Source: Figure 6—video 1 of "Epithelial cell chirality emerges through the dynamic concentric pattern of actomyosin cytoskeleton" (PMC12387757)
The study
The authors culture single, isolated Caco-2 cells (human colorectal epithelial line) on collagen-coated glass, film movements inside them, and test what the actin and myosin cytoskeleton does in these movements.

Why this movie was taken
It is part of the flow analysis of live F-actin images. The cell expresses Lifeact-mEmerald (labels F-actin, shown in grey) and was filmed by lattice light-sheet microscopy. Particle image velocimetry (PIV) estimates the F-actin velocity at each time step. Three panels show the same cell with a colour overlay: angular velocity (degree/hour), azimuthal velocity and radial velocity (both µm/sec), all about the cell centre. In the paper's related plots, positive angular and azimuthal values mean clockwise; the sign of the radial map is not stated for this movie, and its colour bar is labelled vθ like the azimuthal one. The cell is probably an untreated or DMSO control, but the caption's cross-reference is unclear. Images were acquired every 14.8 s; no clock is printed. The scale bar has no printed length (20 µm in the related figure).

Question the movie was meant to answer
How do the speed and direction of F-actin movement vary across the cell and over time?

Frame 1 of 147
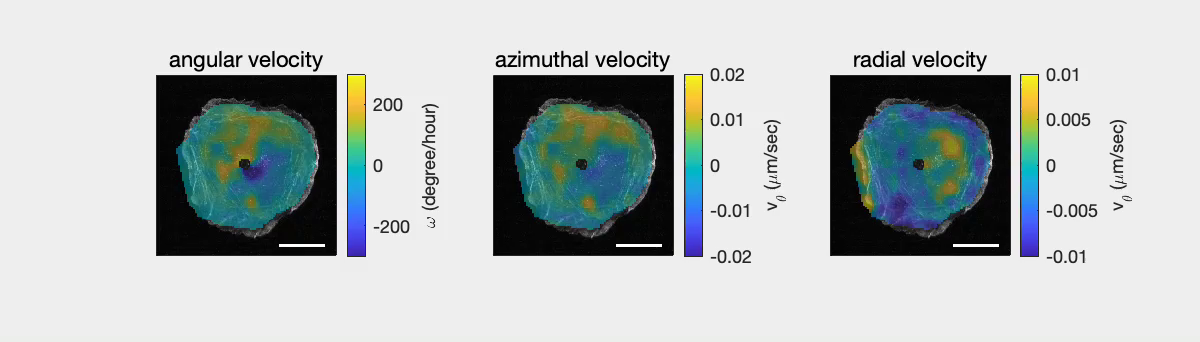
This is a single Caco-2 cell spread on collagen, with no neighbours to orient it, so any consistent rotation of its cytoskeleton would have to arise from within. Lifeact-mEmerald shows a thin, ruffled actin rim, probably lamellipodial, long bundles curving along the flanks, and small puncta over the middle. In spread cells generally, actin polymerises at the edge and myosin II pulls the network inward; because actin filaments are helical, filament assembly or motor sliding can add a sideways twist. PIV splits the motion into turning and inward–outward parts, asking whether local flows add up to a swirl.

At this moment the cortex is moving in patches, without a uniform swirl, although clockwise motion covers about 60% of the mapped area and anticlockwise about a third. F-actin along the upper side and part of the central region moves clockwise, while actin beside the centre and toward the lower right moves anticlockwise. Negative radial values mean inward here, because the labelled actin itself shifts that way, so their presence along most of the periphery is retrograde flow. Outward motion marks the interior on one side and a strip at the opposite edge, where the mapped area reaches beyond the actin rim. Opposite turning across the centre fits mainly a sideways slide of the inner network, at about 0.005 µm/s toward its puncta-rich side. One time step cannot establish a lasting chiral bias.

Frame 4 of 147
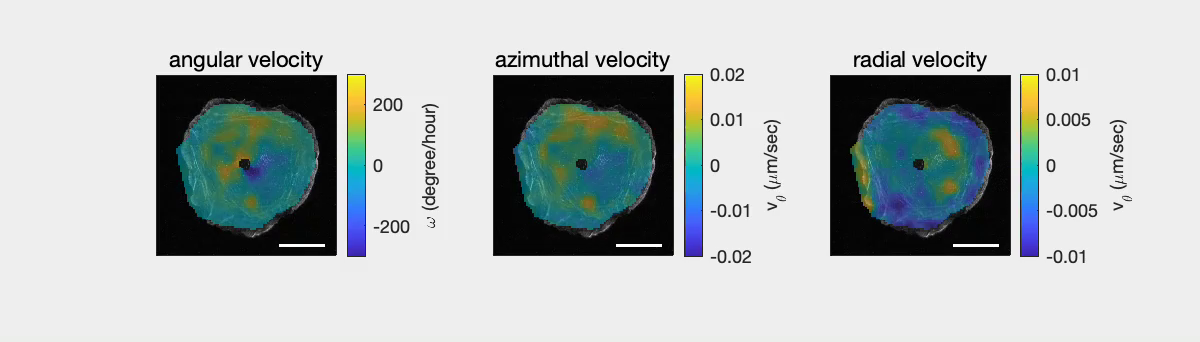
Over one 14.8-s time step the actin network keeps its patchwork of opposing flows. F-actin still moves clockwise in the arc inside one edge and in small islands nearer the centre, while the sector rich in puncta still moves anticlockwise. Anticlockwise motion weakens most, the outward patches fade, and the inner network's sideways slide slows from about 0.005 to 0.003 µm/s, but there is no reversal or spreading swirl. The maps change so gradually that they were probably smoothed over several time steps, so this persistence is weak evidence for long-lived flow.

At roughly 0.01 µm/s, actin would travel only about 0.15 µm in this interval, which fits the nearly unchanged bundles and rim. A crosslinked network under myosin tension would probably move in such coherent patches, because neighbouring filaments drag one another. The slight slowing could reflect shifting local tension or adhesion, or simply measurement noise. The cell still shows no uniform rotation.

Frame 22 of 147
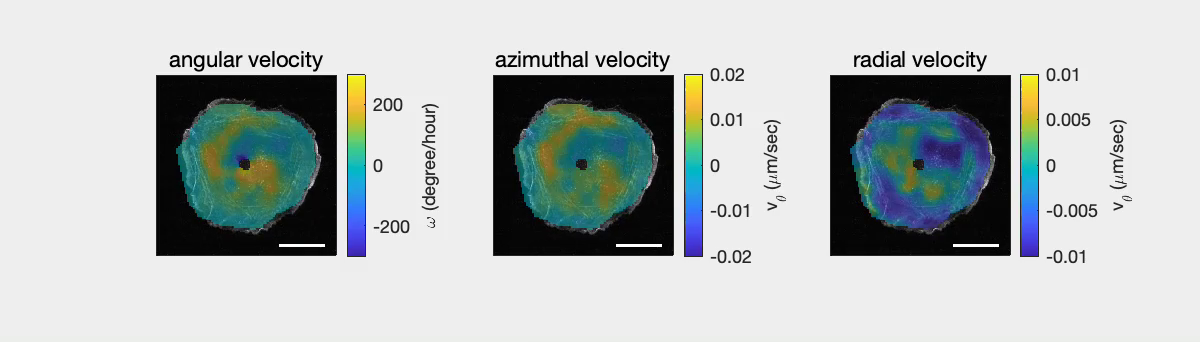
Over about 89 s the inner actin network reverses its sideways drift, while clockwise flow joins into a longer swirl around it. The anticlockwise sector fades within about 45 s, and clockwise flow then extends as a curved band around much of the interior, covering about 80% of the mapped area at its widest and 76% at the end. Anticlockwise motion remains on one side of the centre.

In the puncta-rich sector, radial velocity flips from outward to strongly inward, while outward values grow across the centre. F-actin here first moved toward the nearby flank and now moves through the middle toward the opposite flank. The turning signs beside the centre swap to match, which strengthens the earlier idea of a shifting inner network. The drift nearly stalls while its heading swings, and then speeds up to about 0.004 µm/s.

A change in myosin tension or adhesion on one side could tip such a tug-of-war, though neither is labelled. The periphery keeps flowing inward, consistent with continued retrograde flow, and its bundles turn little. Mean turning is about 0.005 µm/s clockwise between the centre and the periphery but only half that nearer the edge, so the clockwise bias lies mainly in the interior, and rotation is still not uniform.

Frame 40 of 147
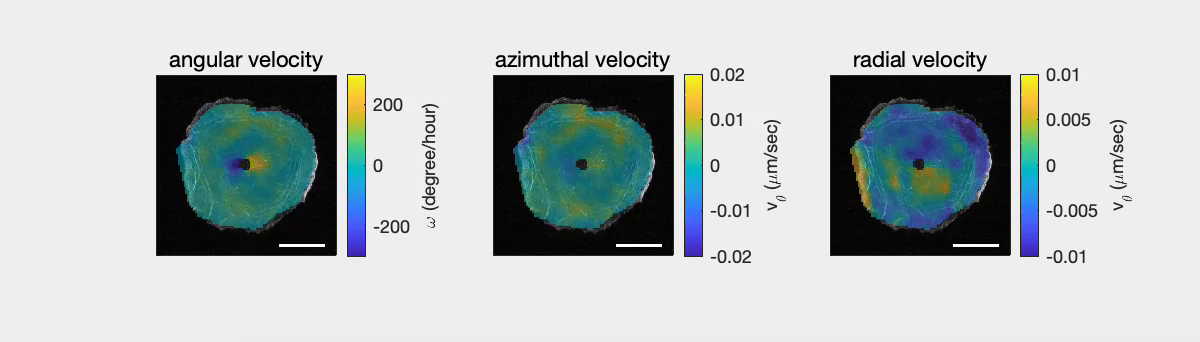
The clockwise swirl weakens over about 89 s, and the inner actin network keeps sliding, with its direction turning toward the lower edge. The broad clockwise band breaks into weak patches, leaving mainly anticlockwise motion on one side of the centre and clockwise on the other. The strongly inward patch in the puncta-rich sector shrinks toward the centre, while outward motion gathers on the side facing it. All four signs fit one drift across the centre at about 0.004 µm/s, and average turning of the inner network falls almost to zero, so these strong angular values are mostly translation, not spin.

On the flank opposite the puncta-rich sector, an outward strip strengthens within about 40 s and then persists, while actin at the rim beyond that sector still moves inward. The cell edge on this flank advances by about 0.8 µm over the interval, so protrusion outpaces retrograde flow there and PIV is partly following the moving rim itself. Uneven myosin pull or adhesion could produce both asymmetries. The earlier swirl was therefore at least partly transient.

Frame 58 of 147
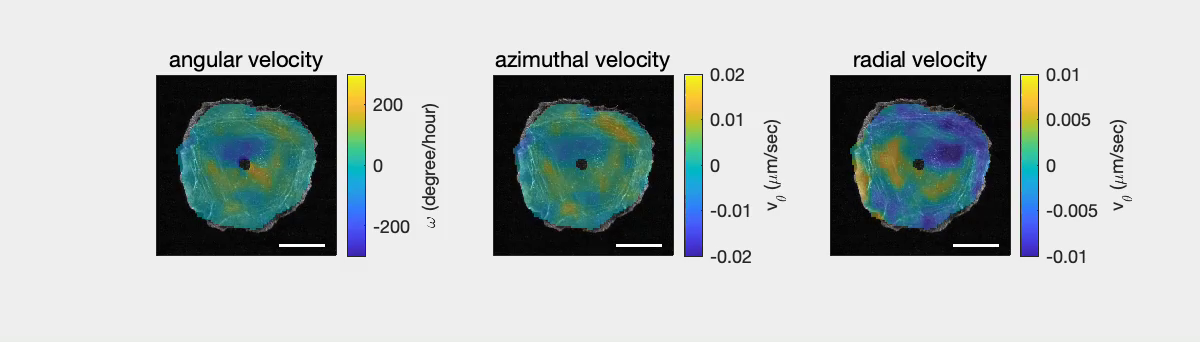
The inner actin network keeps sliding over about 89 s, but its drift swings round from the lower edge toward the flank opposite the puncta-rich sector and quickens to about 0.005 µm/s. The anticlockwise patch beside the centre moves to the side above it and widens, while clockwise motion shifts below it. Outward values spread through the interior facing that flank, and an inward patch deepens on the puncta-rich side, so the signs again fit mainly translation. The turn is gradual, as expected if the balance of myosin pull and adhesion shifts around the cell, although neither is labelled.

Translation does not explain everything: actin in the outer arc beyond the anticlockwise patch flows clockwise, so outer and inner networks probably shear past each other. The swirl has therefore not vanished, but remains broken.

The cell is also shifting its footprint. The bright actin rim beyond the puncta-rich sector dims, suggesting that a ruffle or lamellipodium there collapsed or disassembled, while the edge on the opposite flank advances by roughly 1.5 µm. Inward flow persists on the dimming side, consistent with continued retrograde pull.

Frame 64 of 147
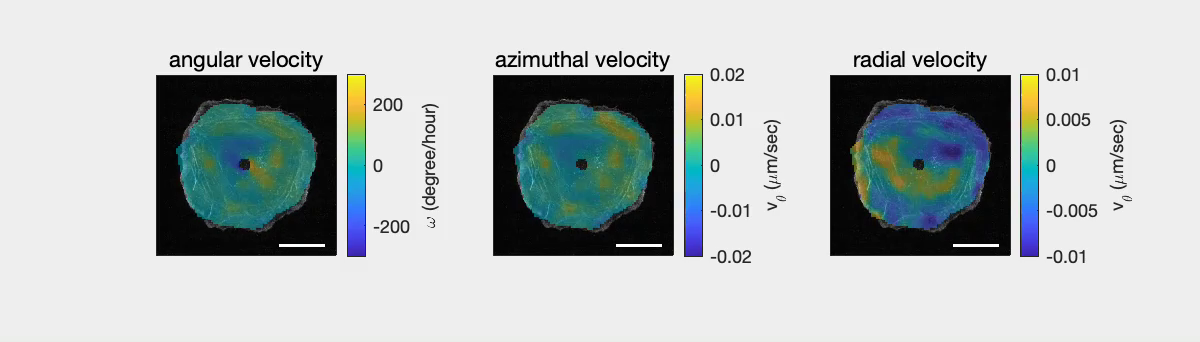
The inner actin network keeps drifting over about 30 s, but more slowly above the centre, and its direction turns back toward the lower edge. The anticlockwise patch there weakens and its strongest part shifts toward the flank opposite the puncta-rich sector, while clockwise motion strengthens modestly within that sector. The separate outward patches join into an arc beneath the centre, facing the still inward-moving puncta-rich side. The drift is thus tilting from that flank toward the lower side, opposite in sense to the turn just before it, so the heading wanders rather than rotating steadily.

Beneath this arc, peripheral actin still moves inward, so outward inner flow and inward edge flow converge. Filaments there must be compressed, disassembled or displaced out of plane, although no clear actin build-up is visible.

The outer clockwise arc hardly changes while the inner patch weakens, so the two regions still move differently. This supports local shear rather than a whole-cell swirl.

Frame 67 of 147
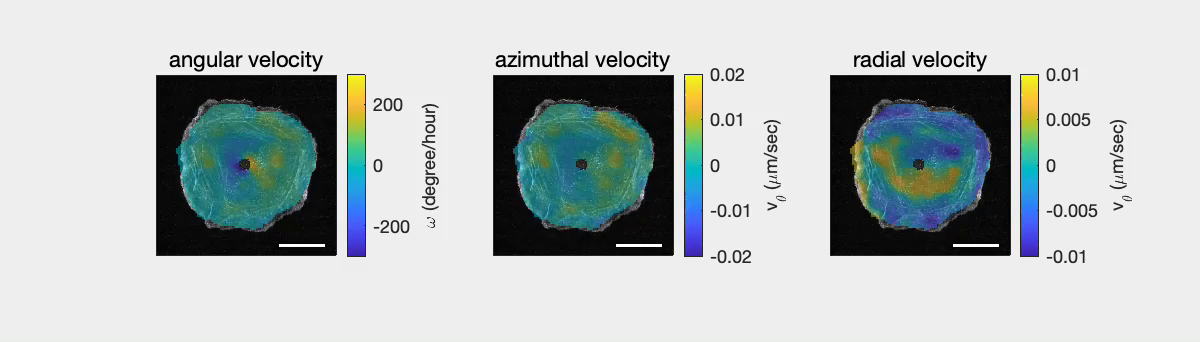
The inner actin network keeps turning its drift over one 15-s step, now heading mainly toward the lower edge at about 0.004 µm/s. Anticlockwise motion weakens above the centre and extends down the side opposite the puncta-rich sector, while clockwise motion persists on the puncta-rich side. Beneath the centre, the outward arc strengthens. Both flanks and the network below are moving the same way, so this pattern is again mainly translation. The heading changes without the network itself having to spin, probably because the balance of myosin pull and adhesion keeps shifting around the cell.

Actin along the lower periphery still flows inward, so the stronger outward inner flow still meets retrograde flow there. No clear band of accumulated actin marks that boundary, which fits local disassembly or out-of-plane displacement, though 15 s at these speeds is too short for much build-up. The outer clockwise arc stays almost unchanged, so the shear between inner and outer networks persists.

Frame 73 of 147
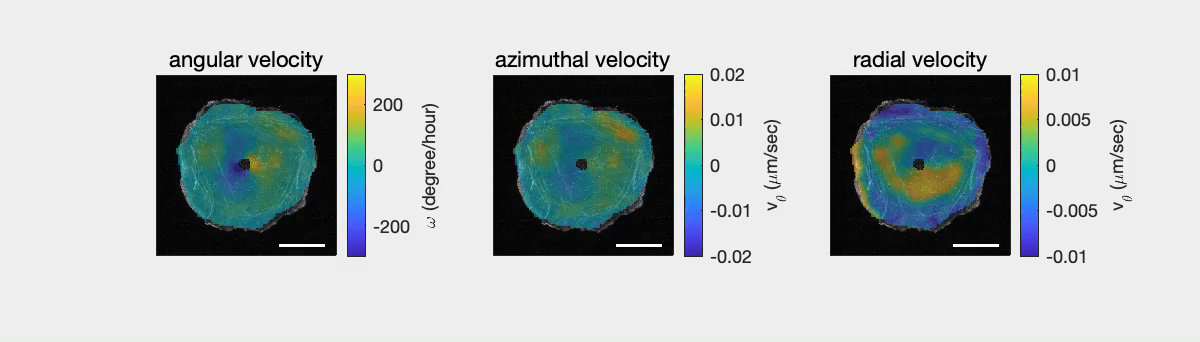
The inner actin network keeps drifting toward the lower edge over about 30 s, and its heading now changes less than before. The inward patch in the puncta-rich sector fades steadily, leaving inward motion mainly just above the centre, while the outward arc below persists. Anticlockwise motion on one side of the centre and clockwise on the other still fit this downward drift.

Translation now explains less of the pattern, because the broad outward arc is not matched by an equally strong inward region across the centre. The inner network is also spreading, at roughly 3% in area per minute, so new filaments may be filling in behind it or entering from another height; uneven drag could also make parts of one network move at different speeds.

Clockwise flow in the outer arc strengthens slightly, while actin nearer the centre does not follow; averaged over the cell, clockwise turning is now weak, at about 0.001 µm/s. Bundles in the outer arc run along the flow, so they may be sliding lengthwise under myosin pull, which would maintain the local shear without whole-cell rotation.

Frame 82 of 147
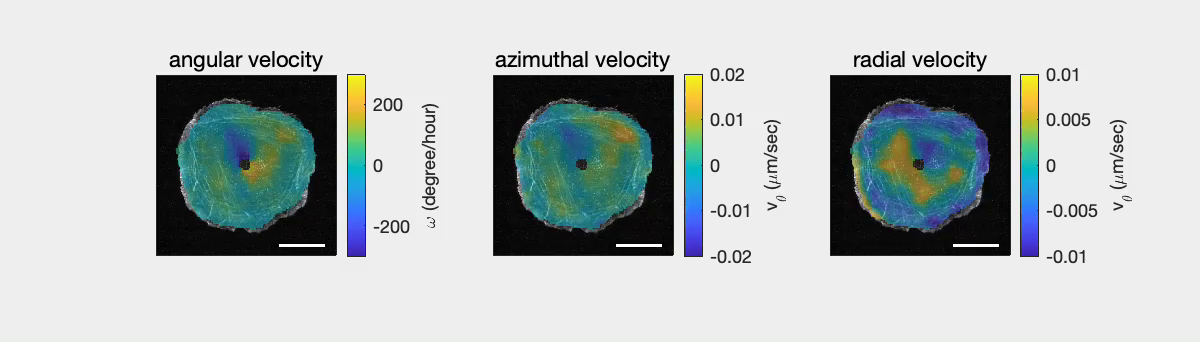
The inner actin network swings its drift over about 44 s, from the lower edge back toward the flank opposite the puncta-rich sector. The anticlockwise patch moves from beside the centre to just above it, while clockwise motion shifts below and toward the puncta-rich side. Outward patches on the opposite flank merge and extend to the centre, the arc on the puncta-rich side shrinks to an island, and the inward patch above the centre deepens. Inward and outward regions now oppose each other more clearly, so translation again explains much of the pattern.

The heading has now moved between this flank and the lower edge repeatedly, so it is not a steady chiral progression. Fluctuating myosin pull or adhesion around the cell would probably produce such wandering.

Clockwise flow in the outer arc persists, and most of the periphery keeps flowing inward. The outer flow is thus steadier than the inner drift. On the opposite flank the cell edge keeps advancing, by a little under 1 µm here, in the same direction as the renewed drift.

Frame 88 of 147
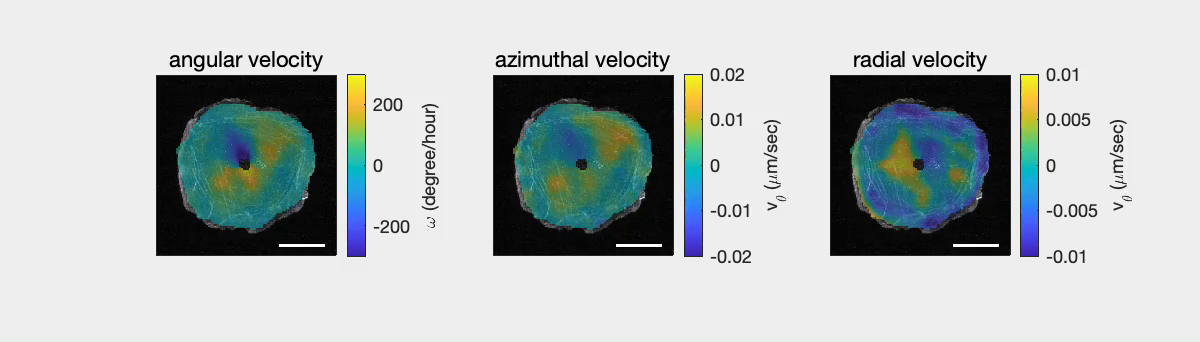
The inner actin network commits more strongly over about 30 s to sliding toward the flank opposite the puncta-rich sector, reaching about 0.006 µm/s. Anticlockwise motion intensifies above the centre, and clockwise motion gathers below it and toward that flank, where outward values persist. This is still mainly translation, now on a steadier heading.

Clockwise flow in the outer arc extends inward above the puncta-rich sector, beside the anticlockwise patch. Actin on the two sides of this boundary therefore moves apart around the centre, while inward motion there supplies the gap. The network is probably being stretched sideways, with incoming or newly assembled filaments filling in. This refines the earlier picture of shear between inner and outer networks: the divide now also runs across the interior.

Along the opposite flank's edge, the outward strip weakens even though inner actin still flows toward it. The cell edge there has advanced beyond the mapped area and is still creeping outward, so the fading strip need not mean that protrusion has stopped; the map now covers actin behind the rim, where retrograde flow is stronger.

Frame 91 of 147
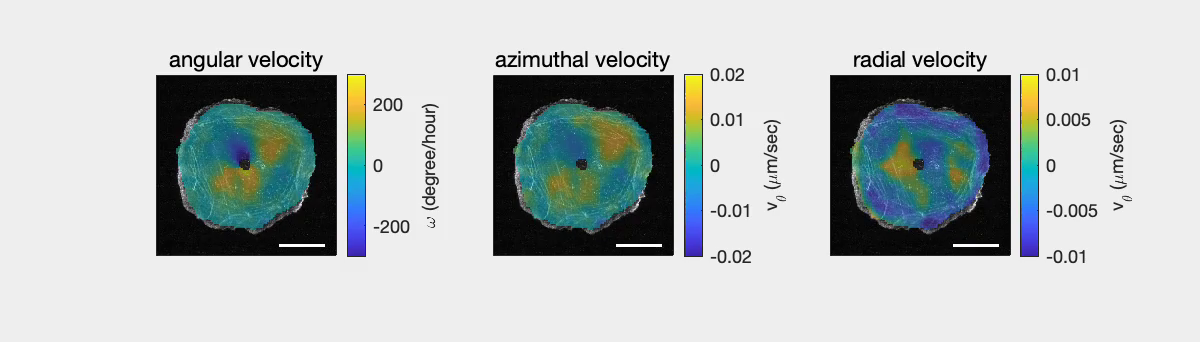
The inner actin network starts pulling apart sideways over one 15-s step, while its main slide toward the flank opposite the puncta-rich sector continues only slightly slower. On the puncta-rich side, the separate outward patches grow and join into an arc, while outward motion persists on the opposite side. The inward patch above the centre pales and broadens, and anticlockwise motion there weakens slightly. Actin now moves outward on both sides, so translation explains somewhat less of the pattern, and the earlier stretching idea gains support. Opposing myosin pull on the two sides could produce this, with actin drawn in from above, where inward flow spreads along the upper cortex.

The new outward arc meets inward edge flow near a curved bundle on the puncta-rich side. Convergence could help maintain that bundle, but it was already there and has not visibly thickened. Clockwise flow strengthens above the puncta-rich sector and persists below the centre, still without a closed swirl.

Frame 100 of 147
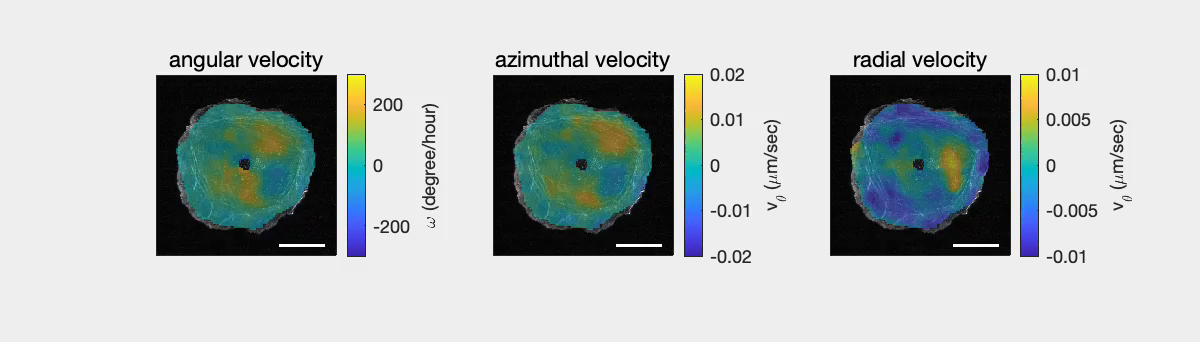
The inner actin network stops sliding over about 44 s and begins to turn clockwise. Its drift toward the flank opposite the puncta-rich sector falls from about 0.0055 µm/s to almost nothing, and the outward values there decline steadily. Anticlockwise motion above the centre disappears, as does the inward patch beside it. Clockwise flow reaches across the upper interior, persists below the centre and joins along the opposite flank, so it now covers about 84% of the mapped area, up from 68%.

Translation explains almost none of the inner pattern by the end, while rotation, at roughly 80 degrees per hour, explains about half. Release of the dominant one-sided pull may have unmasked a clockwise twist that the drift had partly hidden; a real rise in chiral driving would look the same.

The swirl is not uniform. On the puncta-rich side, outward patches merge into a stronger one, and an anticlockwise patch grows below it, so actin there converges locally on the curved bundle. Inward edge flow opposes this motion, but the bundle has not clearly thickened. Myosin pull toward that flank or changing adhesion could cause it; neither is labelled.

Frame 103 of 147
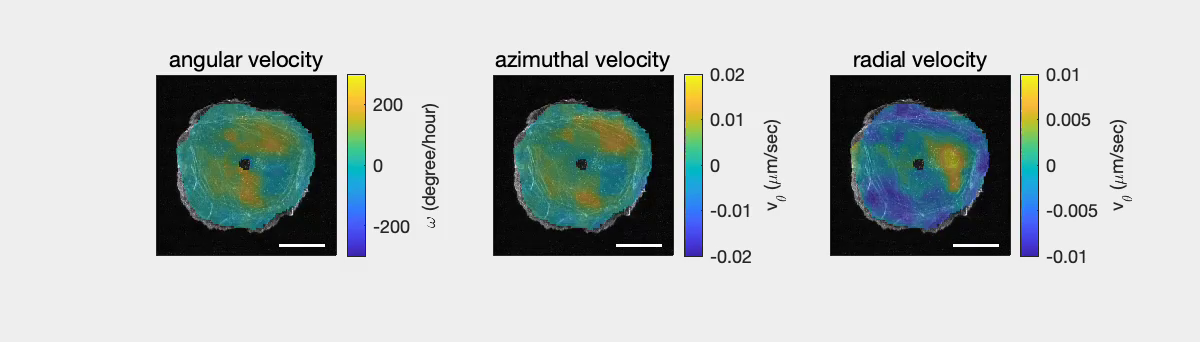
The clockwise swirl around the inner actin network becomes more continuous over one 15-s step, while actin on the puncta-rich side flows harder toward its flank. The outward patch there strengthens and widens toward the centre, and the inward region on the lower opposite side extends toward the centre. Actin thus enters from that side as it leaves toward the puncta-rich flank, but the net drift of the inner network is only about 0.001 µm/s, so this is local throughflow within a turning network rather than one slide.

The anticlockwise patch below that flank fades even as outward flow grows, whereas clockwise flow above broadens across the upper interior and persists below the centre. Averaged around the centre, every direction now has some clockwise motion, although it is close to zero toward the puncta-rich flank. The swirl is therefore nearly closed, but uneven. Myosin-driven sliding along curved bundles or chiral filament assembly could drive it; the movie does not separate them.

Inward edge flow still opposes the outward patch, and the curved bundle between them shows no clear thickening.

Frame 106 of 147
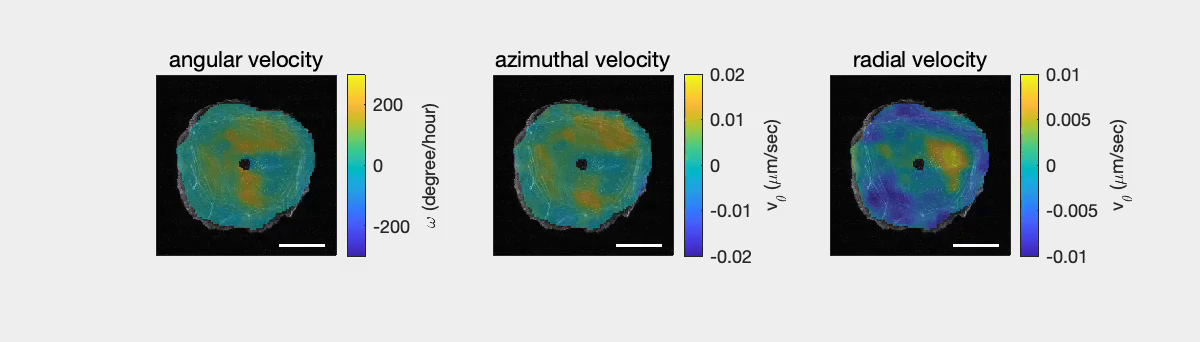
The clockwise actin swirl reaches its widest extent over one 15-s step, covering about 88% of the mapped area. The anticlockwise patch below the puncta-rich flank pales further, and clockwise flow persists above and below the centre. On the opposite flank it strengthens into a band beside the curved bundles, while fading only on the lower part of that side. The inner network turns at roughly 90 degrees per hour, but its net drift stays slow, so spin now outweighs translation.

On the puncta-rich side the outward patch stays strong though slightly narrower, and an inward region deepens on the lower opposite side, so some actin still passes across the cell within the swirl. This throughflow probably accounts for the weak turning toward the puncta-rich flank, where the ring remains thinnest.

Actin beside the opposite flank's bundles is probably sliding along them under myosin pull, making this part of the swirl more independent of the throughflow. Chiral filament assembly could add to it; neither is reported by Lifeact.

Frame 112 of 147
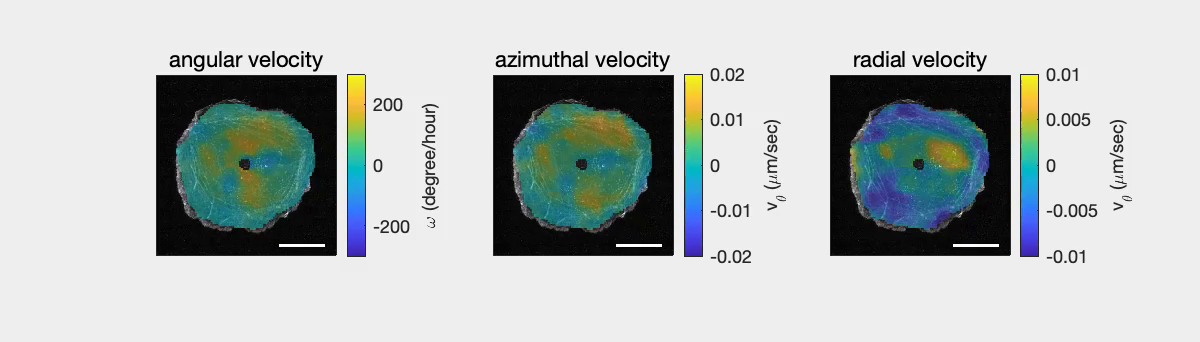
The clockwise actin swirl begins to weaken over about 30 s as the flank opposite the puncta-rich sector develops countercurrents. Clockwise flow beside that flank's bundles shortens, while anticlockwise patches appear at its upper rim and on the lower side of the centre. The change is modest: clockwise motion still covers about 83% of the mapped area and still rings the middle zone on average, and the inner network still turns at about 80 degrees per hour. The bundles themselves remain, so sliding along them is not a steady source of clockwise motion.

Actin still flows toward the puncta-rich flank, where the outward patch persists but loses its lower extension. The new patch below the centre overlaps inward flow heading the same way, so it fits this throughflow. Clockwise flow just beyond it opposes that motion, whereas clockwise flow across the upper interior stays strong and reinforces it, leaving shear across the cell.

At the opposite flank's edge, the outward strip strengthens slightly as the cell edge creeps outward, probably because protrusion there locally outpaces retrograde flow. Uneven adhesion or myosin pull could underlie both changes.

